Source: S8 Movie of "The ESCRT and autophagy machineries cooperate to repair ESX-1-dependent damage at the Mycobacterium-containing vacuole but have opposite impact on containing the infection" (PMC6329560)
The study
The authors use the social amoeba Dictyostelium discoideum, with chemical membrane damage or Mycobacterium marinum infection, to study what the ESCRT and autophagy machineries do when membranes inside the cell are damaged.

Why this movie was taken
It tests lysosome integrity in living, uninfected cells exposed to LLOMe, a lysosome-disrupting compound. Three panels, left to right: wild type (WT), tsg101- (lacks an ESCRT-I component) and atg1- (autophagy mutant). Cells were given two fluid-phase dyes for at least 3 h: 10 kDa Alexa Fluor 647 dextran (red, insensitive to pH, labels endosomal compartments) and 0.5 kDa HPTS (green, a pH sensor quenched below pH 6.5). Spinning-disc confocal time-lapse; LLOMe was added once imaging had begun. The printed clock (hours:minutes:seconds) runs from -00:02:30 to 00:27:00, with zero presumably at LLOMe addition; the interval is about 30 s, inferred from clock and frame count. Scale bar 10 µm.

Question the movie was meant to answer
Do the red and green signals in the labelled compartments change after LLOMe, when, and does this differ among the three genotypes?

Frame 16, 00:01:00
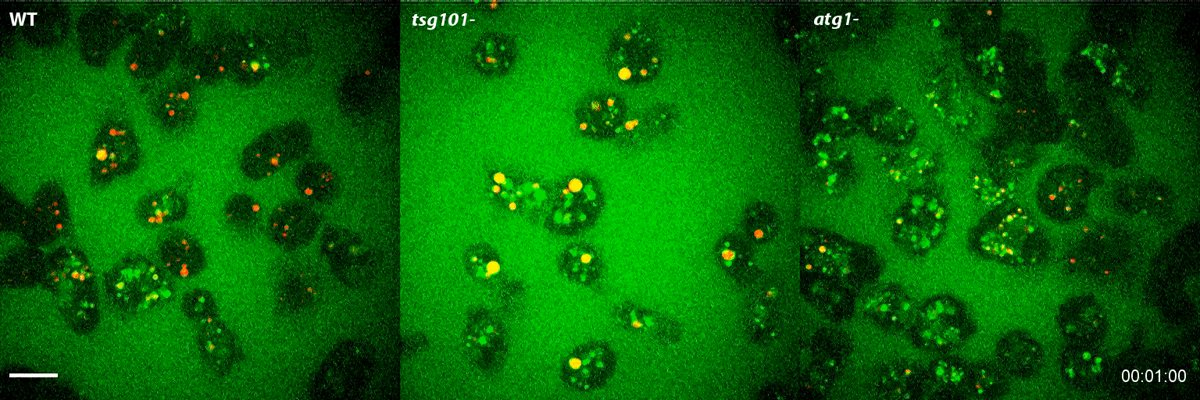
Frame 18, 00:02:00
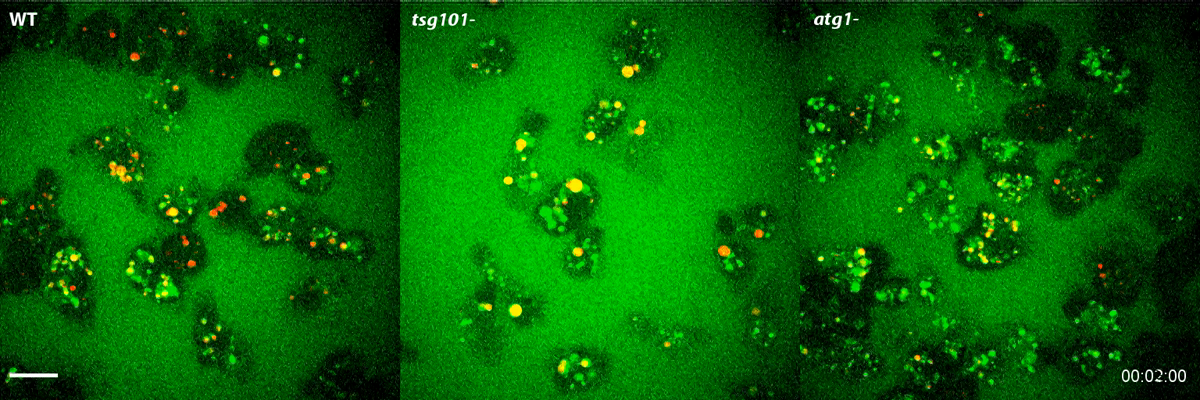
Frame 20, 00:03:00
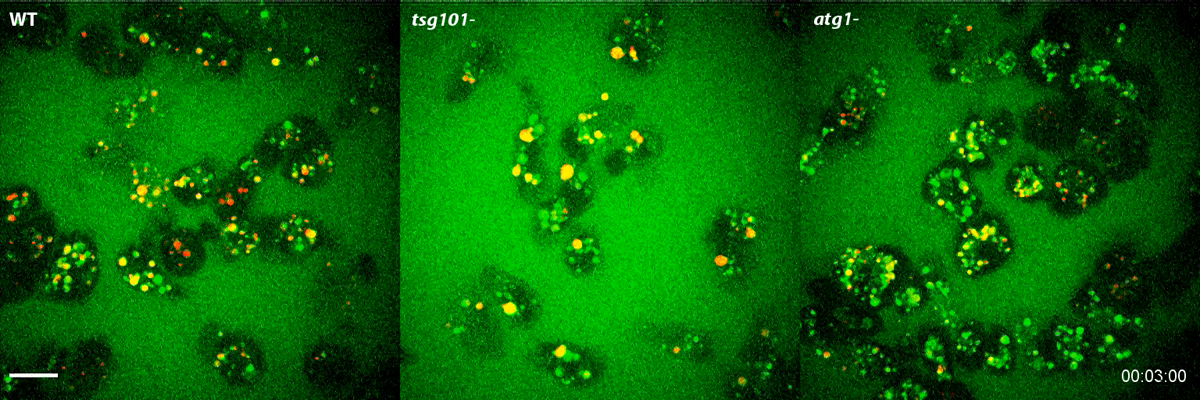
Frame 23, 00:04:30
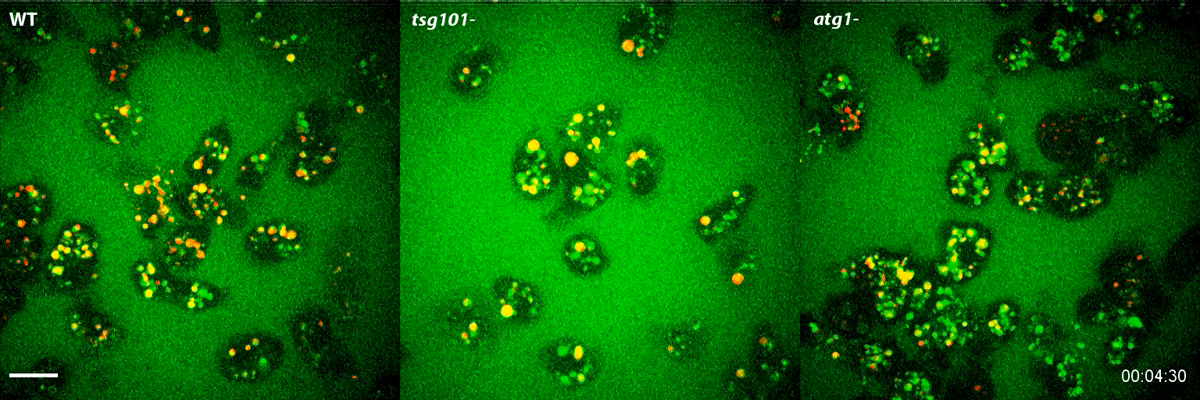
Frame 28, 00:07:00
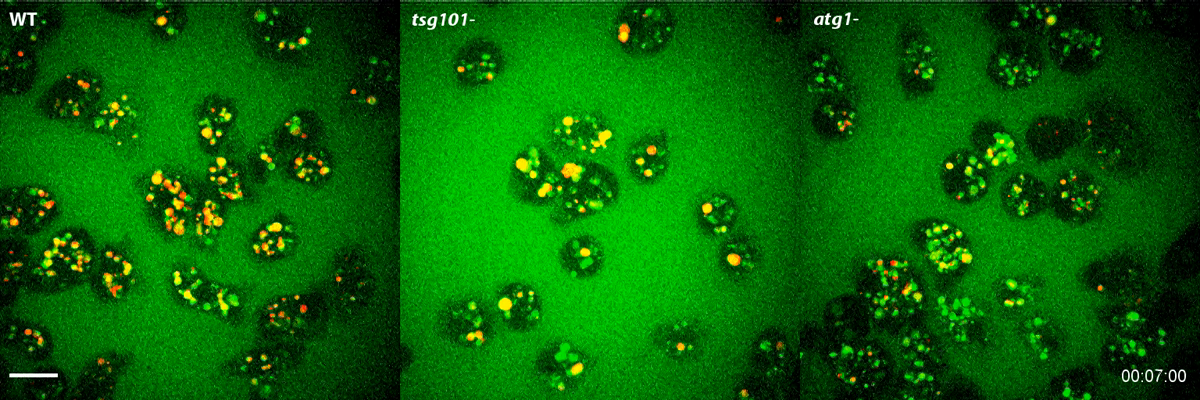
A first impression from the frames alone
WT cells that lose acidity first appear to be the last to shift back. Seen in frames: two WT cells among the earliest and strongest responders (bright by 00:01:00-00:02:00) can be followed by position and remain the most HPTS-bright WT cells at 00:27:00. The slow, patchy responder of about 5.5 min and late-switching cells near the left edge end mostly dextran-dominant. Inference: each cell may carry a persistent damage dose or sensitivity (LLOMe uptake, cathepsin C-like activity, V-ATPase capacity) that sets both onset and recovery. The near-synchronous population shift would then hide a graded cell-level memory. Main confound: a cell simply loaded with more HPTS relative to dextran would look bright early and late without being more damaged. Only a few cells were tracked by eye.

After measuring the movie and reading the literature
Early-damaged cells end brighter, not clearly recovering later
In one field of wild-type amoebae with chemically leaky lysosomes, cells that lost acidity first did end up brightest, mainly because they were brighter throughout; 12 of 14 began shifting back at 17-21 minutes, whether they had reacted early or late.

The claim needs a tracked correlation of onset with recovery time, repetition in another field, and a control for dye load. Only the first could be run, on 14 wild-type cells in one field (ten from LLOMe addition). It gave no support but is weak: its interval (-0.87 to 0.61) cannot exclude a real link. Identities were checked on crop strips.

The eye-catching part is real. The two large cells low in the group brighten within a minute and are brightest at the end (the second tied with one other), retaining 79% of plateau against 41-61% in the other eight. Earlier onset goes with greater late brightness (rho -0.71). Two further measures favour the reader: the retained fraction (-0.64, p=0.048, fading to -0.45 without those two cells) and the fall of whole-cell green (-0.67, n=10; -0.72, n=14).

Recovery timing per dextran-labelled pixel does not follow. The time to fall below 75% of plateau is unrelated to onset (-0.13), and a step fit that does not impose a late window gives +0.42 (n=10) and +0.12 (n=14). Twelve of 14 cells step down at 17-21 min, the two large cells included, although onsets span 1-5 min; by whole-cell green it is 10 of 14. Late brightness mainly repeats plateau brightness (0.95), and with plateau controlled onset adds little (0.04; 0.27 for n=14). In the tsg101- panel, 11 cells show no onset-t75 link, and half-fall leans the opposite way (+0.66).

The shared fall is not a focus or lamp change: red intensity, red sharpness, object count and medium green stay steady while vesicle green drops. It is seen as HPTS dimming; re-acidification is the likely reading, but escape of the small dye is not excluded. Dye loading and vesicle type clearly differ between cells, and red is clipped. They may explain persistent brightness, but constant loading cannot explain why two cells keep a larger fraction. Two cells cannot establish a memory of damage, and no damage or protease probe was present.

The paper calls the wild-type rise synchronous and plots to 15 min with wild type set to 1 (Fig 6), so neither spread nor fall is visible. Figs 4, 5 and S3 show other LLOMe readouts. Recovery of wild-type Dictyostelium within 25 min was later shown with LysoSensor (PMC10181826). What is left as new is modest: staggered onset with a near-shared turn-down, in one field, cause untested. Verdict: the brightness ranking is confirmed; damage memory is not supported and not refuted.

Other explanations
Probabilities are not exclusive.
a) A per-cell damage dose or sensitivity sets both onset and recovery (about 20%). For: onset vs late brightness -0.71, retained fraction -0.64, whole-cell fall -0.67; E1/E2 incomplete; wide interval on the null. Against: t75 -0.13, step time +0.42 and +0.12; four equally early cells fall with the late ones; tsg101- does not show it. No damage or protease measurement exists in this movie.
b) E1 and E2 are genuinely partial recoverers (about 40%). For: retain 79%, absolute drop 17-19 units vs 25-43 in the other 8. Against: 2 of 14 cells; E1 green-clipped; their decline still begins at 18.5-19 min.
c) Focus, illumination or display change makes the shared fall (about 3%). Against: steady red intensity, red sharpness, object count and medium green.
d) HPTS escape or bleaching instead of re-acidification (about 20%). Bleaching is disfavoured by a plateau then a step, at 11-15 min in tsg101- and about 19 min in WT; loss of the small dye cannot be separated from pH with this probe.
e) Tracking error (about 5%): strips checked; 4-px jitter leaves the result unchanged.

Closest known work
Nearest: PMC10181826 (TrafE, eLife 2023; opened). Same organism, LLOMe and live lysosomal pH dye; WT LysoSensor falls and returns to its initial level within 25 min, trafE-KO stays low. It already covers WT recovery on this time scale. Left as new: staggered onset against a near-shared turn-down, cell by cell, in one field.
PMC8986845 (opened): mammalian LysoTracker loss and recovery after GPN washout, delayed without sphingomyelin; no cell-level onset-recovery link in the passages read.
PMC7224388 (opened): LLOMe in fibroblasts; most recover over hours, some die.
PMC6345847 (opened): single-cell event-time correlation of lysosomal permeabilisation with death markers; a method precedent, not recovery.
PMC11698090 (opened): ratiometric lysosomal pH probe with LLOMe; nothing on onset-recovery in the passages returned.
PMC10653851 (opened): Dictyostelium OSBP8 repair; LysoSensor on infected vacuoles.
Searches returned no paper whose title or opening describes single-cell onset vs recovery; this is not proof of absence.

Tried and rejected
HPTS/dextran ratio as main readout: red is clipped. Whole-cell green: mixes vesicle area with brightness and gives unstable steps (C6, C17), but its contrary correlation is reported. The half-fall measure is windowed (searched after 12 min), so it was re-tested with a step fit starting 2.5 min after onset. C7, C9 and C10: no unambiguous identity. Tests that cannot be run here: other WT fields or dishes, dye-load normalisation, a ratiometric pH probe, a protease or damage probe, LLOMe washout. atg1- not tracked (crowded, moving); its population green in red pixels fell only from 191 to 175 between 6-12 and 25-27 min.

